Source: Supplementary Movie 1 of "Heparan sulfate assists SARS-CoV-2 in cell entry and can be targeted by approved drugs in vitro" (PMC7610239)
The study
The authors examine cell entry of SARS-CoV and SARS-CoV-2 pseudoviral particles in cultured human cells and test approved drugs on it. For some drugs they also film the actin cytoskeleton in living cells before and after adding the drug.

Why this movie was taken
It appears to be the untreated recording of a cell that is filmed again after Sunitinib (5 µM) in the next movie. The cell is a U2OS cell stably expressing Tractin-EGFP, a label for actin filaments, shown in greyscale (brighter means more label). No virus is mentioned for this recording. Single panel, live confocal imaging; the printed clock runs from 0 to 410 s over 42 frames, about 10 s apart. Scale bar 5 µm.

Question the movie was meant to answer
How are actin filaments arranged in the cell interior and at its edge without drug, and do they change over about 7 min?

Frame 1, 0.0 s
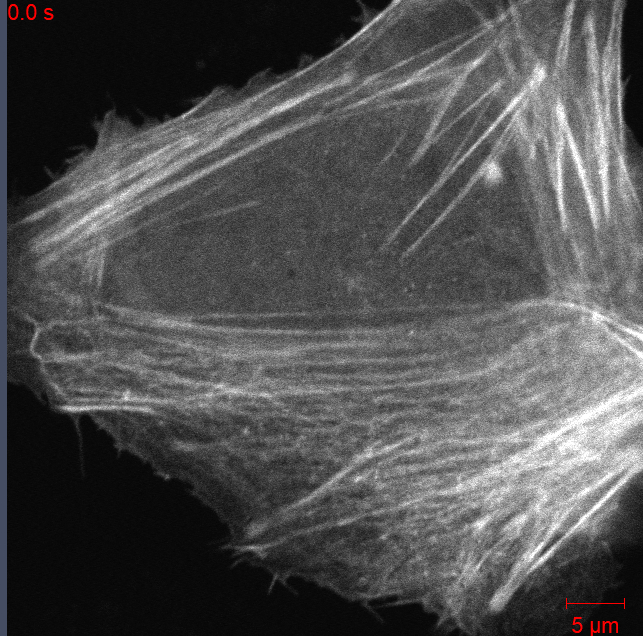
These U2OS cells, flat and spread on their substrate, carry their shape and tension on actin. In such cells, filaments bundled by crosslinkers and myosin II form contractile stress fibres, usually anchored at focal adhesions. A thinner cortical mesh lies under the membrane, and polymerisation at the edge pushes out ruffles and filopodia. Tractin-EGFP binds filamentous actin, so brightness reports local filament density, but adhesions and myosin are unlabelled. Actin can also help shape and move membrane during uptake, which is why its state matters for virus entry. This recording apparently sets the drug-free baseline before Sunitinib.

At time zero the stress-fibre system is well developed. Thick parallel cables run along the upper margin and the right side, framing an interior with only faint, diffuse label, into which a few straight bundles project and end, perhaps at adhesions or by leaving the focal plane. Below it, finer, gently curved fibres lie within a dense meshwork; this may be a second cell meeting or overlapping the first, though the boundary is not certain. The free edges bear short spikes and one longer thread, probably filopodia or retraction fibres; one frame cannot tell which. The rounded actin-rich spot near the interior bundles is unidentified. No broad, bright lamellipodium is evident, suggesting anchored, tensioned cells rather than rapidly advancing ones.

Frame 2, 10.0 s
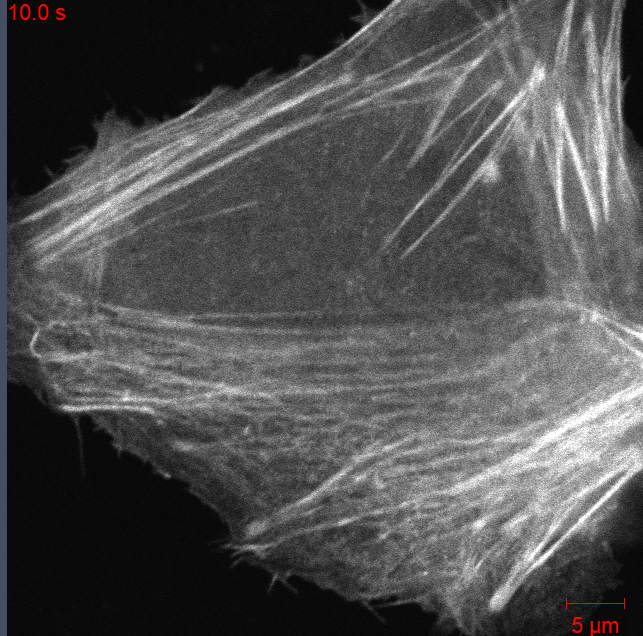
The stress-fibre network holds its arrangement over these 10 s. The thick cables along the upper margin and right side, and the straight bundles projecting into the interior, keep their positions, as expected if they are anchored and under steady tension. In other cells, actin in stress fibres exchanges with a time constant of about 5 min (PMC9639824), so little turnover is expected in so short a step, and this label could not show it anyway.

The finer, curved fibres and the arc bordering the dark interior look fainter, while the upper cables and the blunt end of the lowest thick cable look stronger. Because these differences are opposite in the two groups, spread over many fibres and without sliding or breakage, a small focus shift toward the substrate is more likely than filament loss or assembly. The long thread at the lower margin stays in place, and a short new spike shows on the margin beside it, either a real protrusion or one brought into focus. The rest of the edge shows no clear advance beyond what that focus shift would produce.

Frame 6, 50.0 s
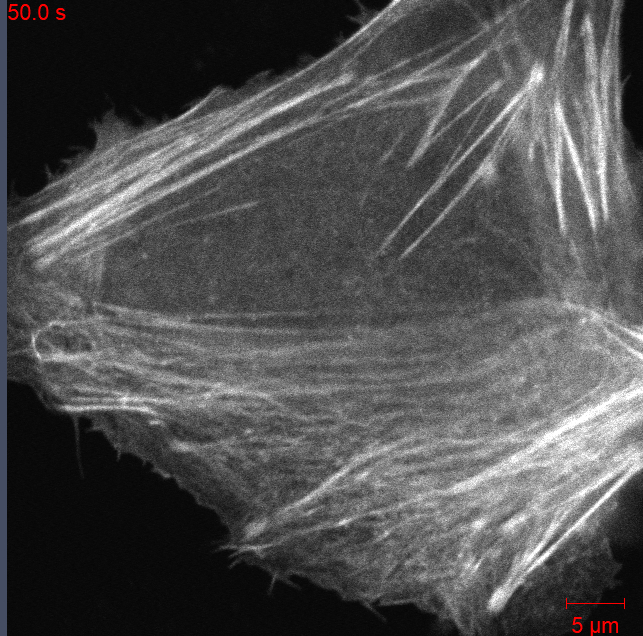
The large stress fibres keep their arrangement, while the actin around them is locally remodelled. Of the two long straight bundles projecting into the interior, the upper one can be followed roughly 0.5–1 µm farther at its inner tip, mostly because its faint end brightens in the last 10–20 s, while its neighbour ends about where it did before. That contrast argues against simple stage drift. The bundle may be thickening a previously faint end, or tilting into focus; growth at an adhesion is unlikely, because bundles in U2OS cells elongate there at only about 0.25 µm per minute, and contractile ones far more slowly (PMC4714978).

At the narrow left end, the actin-lined loop becomes rounder and more closed, probably as a small membrane fold or ruffle changes shape; without a membrane or cargo marker, uptake cannot be inferred. On the lower margin, the spike beside the long thread reaches partway toward it. The rounded spot by the interior bundles becomes weaker. The thick cables and long thread persist, and the diffuse dimming noted earlier does not become a progressive loss of fibres.

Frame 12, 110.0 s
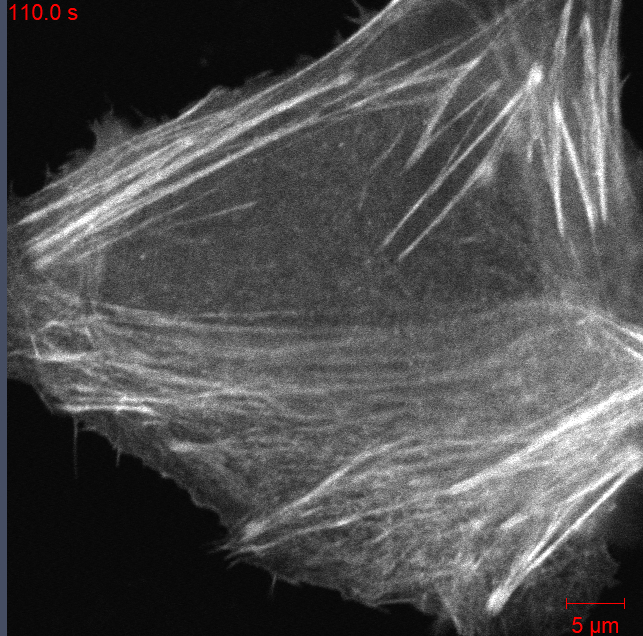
The tension-bearing actin scaffold holds its layout for another minute, while the cell's lower margin knits itself to the long thread. A short finger from the neighbouring margin crosses the gap and meets the thread near its base at about 80–100 s, enclosing a small hole, and the margin there moves about 1 µm along the shaft. In spreading fibroblasts, lamellipodia similarly advance along filopodia towards their adhesions (PMC4167701), so the thread is probably stuck to the substrate and guiding a local web. It also swings upright from its slanted position, still rooted at the same place.

The upper interior bundle stops lengthening: its inner tip is level with or slightly short of its 50 s position, which favours a faint end moving through focus, or a brief fluctuation, over sustained actin addition.

The actin-lined loop at the narrow end loses its rounded outline; its outer rim fades, while a short straight rod brightens at its inner shoulder. This looks more like a pliable fold or ruffle reshaping than a closing uptake cup, though membrane is unlabelled. The blunt start of the oblique cable stands out more sharply, through local bundling or a slight focus change.

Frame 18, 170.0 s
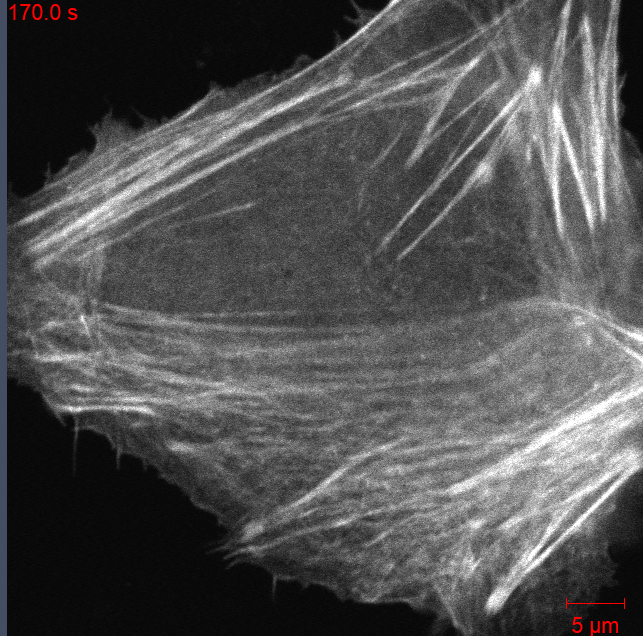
The anchored stress fibres keep their layout, while the thin actin at the narrow end and margin is reorganised. Both long interior bundles hold their inner tips within a few tenths of a micrometre, so the earlier lengthening of the upper one was not the start of sustained growth.

The clearest change is at the narrow end. The loop's outer limb thins and is almost gone by about 160 s, leaving it open on that side, while the short rod at its inner shoulder grows longer and brighter. Filaments are probably being lost or leaving focus on one side of a fold as a separate bundle, or a second fold seen edge-on, forms on the other. On the lower margin, the small hole between the long thread and the neighbouring edge fills by about 130 s, completing a web at the thread's base; the thread stays rooted.

Along the arc bordering the dark interior, toward the side cables, the diffuse band sharpens modestly into a narrow rim. Loose filaments may be gathering, or the arc may be moving into focus, since it had faded earlier without breaking. Small bright actin spots appear just beneath it within 10–20 s and remain visible; they could be short-lived assembly sites, endocytic patches or small folds.

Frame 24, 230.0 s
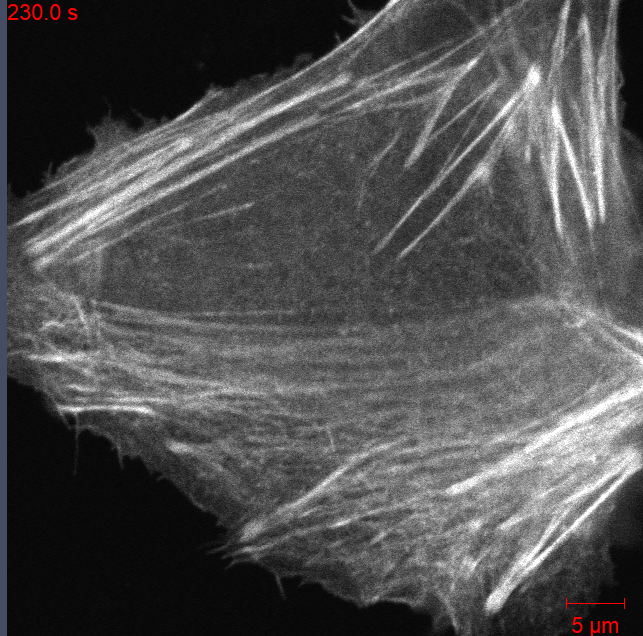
The stress fibres keep their anchorage through another minute, and much of the apparent remodelling looks like a small change in the optical section. The arc bordering the dark interior alternates between a crisp rim and a diffuse band, ending diffuse, so my earlier suggestion that loose filaments were gathering into a bundle is weakened. As it blurs, the blunt inner ends of the oblique cable and of some upper cables stand out, and faint short streaks appear in the interior. The upper interior bundle reaches slightly farther while its neighbour stays put. Together these fit a plane settling nearer the substrate, where fibre ends usually meet adhesions, although local actin gain at those ends remains possible. The rounded spot beside the bundles flares again near 210 s and then weakens, so its earlier dimming was not a steady loss.

Finer actin does rearrange. At the narrow end, the rod at the loop's shoulder lengthens to about 3 µm, then dims, while the loop stays open on its outer side. A strand from the narrow end now reaches the long thread's base from the other side and encloses a second small hole. A short thread crosses the lower meshwork and a rooted spike on the lower margin tilts, while the cell edge elsewhere neither advances nor retracts appreciably.

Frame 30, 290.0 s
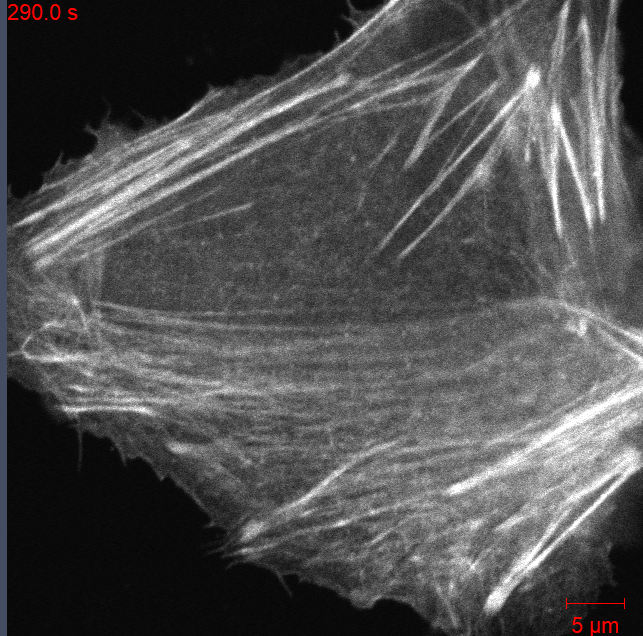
The cell keeps its anchored stress fibres in place while small actin structures at its narrow end and near the side cables assemble or reshape within tens of seconds. The oblique cable and both long interior bundles hold their inner ends, so tension-bearing anchorage still looks steady.

At the narrow end, a new outer limb appears between about 260 and 280 s and closes the open outline into a pointed, actin-lined loop several micrometres across. Its apex lies about 1 µm farther out than the first loop's rim, so this is a rebuilt or shifted fold rather than the old limb simply returning to focus. That suggests a ruffle or fold that repeatedly reshapes. Its size could suit a macropinocytic cup, but no closure or internalised vesicle is seen.

Where the arc meets the side cables, a faint actin spot grows into a bright, hooked structure about 1–2 µm long. The nearby cables change little, so local polymerisation or a small membrane fold is more likely than focus alone. On the lower margin, the second small hole beside the long thread fills. The edge threads tilt but remain rooted.

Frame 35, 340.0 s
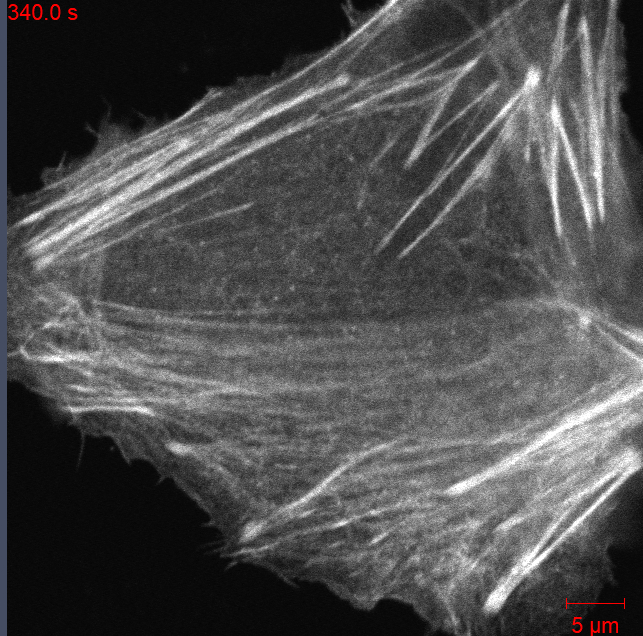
The cell builds and then dismantles a small actin structure beside the side cables while its stress-fibre scaffold stays anchored. The hooked structure under the arc broadens over 10–20 s into an open, ring-like shape about 2 µm across, then shrinks from about 320 s to a compact spot against the arc. The neighbouring cables hardly change, which supports local assembly followed by disassembly or folding back, as in a small ruffle or cup. Actin-coated endocytic membrane could look similar, but no vesicle is seen leaving and membrane is unlabelled.

At the narrow end, thin strands increasingly cross the pointed loop and break up its upper outline while its lower rim persists, and the rod at its shoulder fades. This second breakdown fits a repeatedly reshaping fold better than a cup completing closure.

A delicate mesh becomes clearer between the long bundles' inner tips and the side cables, either cortical filaments assembling or coming into focus. On the lower margin, the spike that had been tilting lies down and begins to merge with the edge, as an unattached filopodium could. The bundle ends and most of the cell edge hold their positions, so drug-free remodelling remains local.

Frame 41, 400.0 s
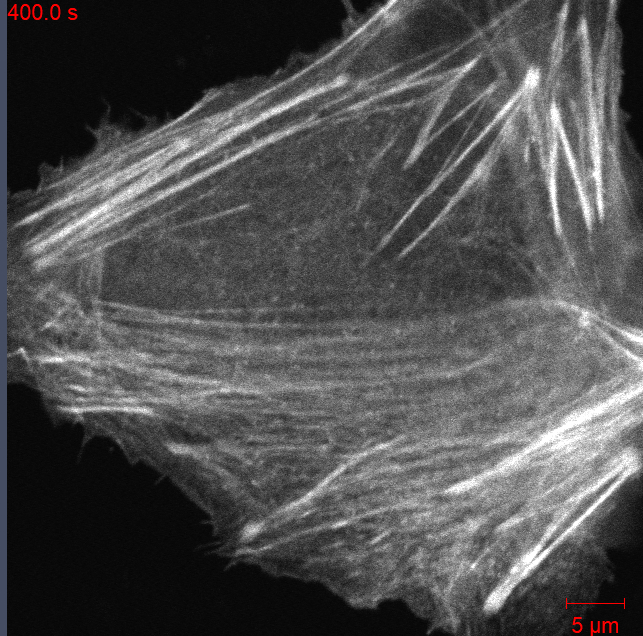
The cell keeps its tension-bearing scaffold to nearly the end of the recording, while its short-lived actin structures subside. At the narrow end, the loop that had begun to break up loses most of its upper and outer outline, leaving short strands, a small kinked remnant at its outer tip and a straighter lower segment. No closed ring or detached vesicle appears, which again favours a collapsing ruffle or fold over completed macropinocytic uptake, though membrane is unlabelled. Beside the side cables, the compact actin spot persists under the arc with a faint, changing fringe but does not rebuild its ring, so that assembly episode appears to have ended.

The arc and the curved fibres below it blur until about 390 s and then sharpen within the last 10 s, as the oblique cable's blunt end dims; so fast and opposite a change probably reflects focus. The fine interior mesh fades more gradually, from about 360 s, so it may be a real but brief filament network. On the lower margin, the spike that had lain down is gone by about 360 s, and the long thread tilts and shortens slightly. The bundles stay anchored: over almost 7 min without drug, remodelling is local, with no progressive loss of stress fibres.

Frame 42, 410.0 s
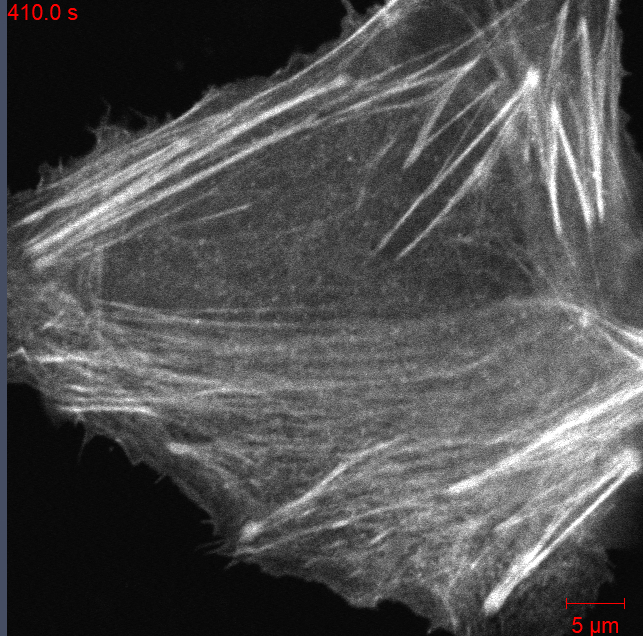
The cell ends the recording with its stress-fibre scaffold still anchored, and nothing new assembles in these last 10 s. The arc and the curved fibres below it turn slightly more diffuse again, while the oblique cable's blunt end and the fine strands beside the side cables barely change. This partly reverses the sharpening seen just before, too quickly and too evenly across separate fibres for filaments to have been rebuilt and lost, so the focus explanation is strengthened. The compact actin spot stays under the arc without rebuilding its ring, and the loop at the narrow end does not re-form.

Without drug, then, the cell keeps thick, tension-bearing bundles for about 7 min, while small folds or ruffles come and go, single spikes collapse, and the margin moves about 1 µm along one thread. Anchorage and crosslinking probably hold the bundles in place even as their actin exchanges. A sustained loss or rearrangement of thick bundles after Sunitinib would stand out against this baseline, whereas brief changes in sharpness, or the gain or loss of a few spikes, would not.

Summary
These spread U2OS cells hold their shape with actin bundles that are probably contractile and adhesion-anchored, while thinner cortical actin rearranges around them. From 0 to 410 s, the thick cables along the upper margin and side and the long interior bundles keep their arrangement. The upper interior bundle can be followed roughly 0.5–1 µm farther by the end, most of it by 50 s, as its faint tip brightens. The edge is nearly stationary except beside the long thread on the lower margin, where a finger meets the thread by about 100 s, two small holes close in turn (by about 130 and 290 s), and the margin moves about 1 µm along the shaft. Some spikes tilt, and one lies down and disappears by about 360 s.

Small structures are less stable. The actin-lined loop at the narrow end rounds up by 50 s, loses its outer limb by about 160 s while a rod grows at its inner shoulder, closes again by 280 s as a pointed loop about 1 µm farther out, and collapses by 400 s. Beside the side cables, a hooked structure grows between 230 and 290 s, opens into a ring, then shrinks from about 320 s to a lasting spot. These are probably folds or ruffles. Many curved fibres below the dark interior look fainter at the end, but their sharpness alternates while cables and fibre ends grow sharper through most of the movie, so a slow focus change toward the substrate probably contributes.

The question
The movie answers this partly. Arrangement is clear at 0 s: thick parallel bundles at the upper margin and side, straight bundles ending within a faintly labelled interior, finer curved fibres and meshwork below, and a spiked edge without a broad lamellipodium. Comparing 0, 230 and 410 s shows that the major bundles persist; the 50, 110, 170, 290 and 340 s frames show local remodelling. Whether the fine fibres truly decline is unresolved, because one optical section cannot separate filament loss from focus change. Adhesions, tension and filament turnover are also not measured. The recording supports a stable drug-free baseline for large bundles in this field, but cannot show a drug effect. The edge is a weaker baseline: another, apparently drug-free cell filmed for the same paper ruffles much more in about 5 min.

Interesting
First, the loop forms, breaks down and re-forms at the same narrow end. This could be a site of repeated ruffling, perhaps with attempted macropinocytosis. I am fairly sure of the shape changes and unsure of the uptake. A membrane dye, fluid-phase dextran and fast z-stacks would test it.

Second, blunt fibre ends become prominent: the oblique cable's end stands out steadily more until about 290 s and remains at 410 s, slightly weaker, and a compact patch near the lower margin is already clear by 110 s. Adhesion-linked actin may be accumulating, but a focal plane nearer the substrate is equally plausible. Paxillin imaged with Tractin in TIRF, with focus lock, would separate these.

Third, the rounded actin spot beside the interior bundles is bright at 0 s, weaker by 50 s, bright again near 210 s and faint by 340–390 s, as its brightest point shifts about 1 µm onto the neighbouring bundle. It could be an actin patch that flares and disassembles, perhaps around an endosome, or a structure moving through focus. I have low confidence in its identity; z-stacks with Arp2/3, clathrin and endosome markers would help.

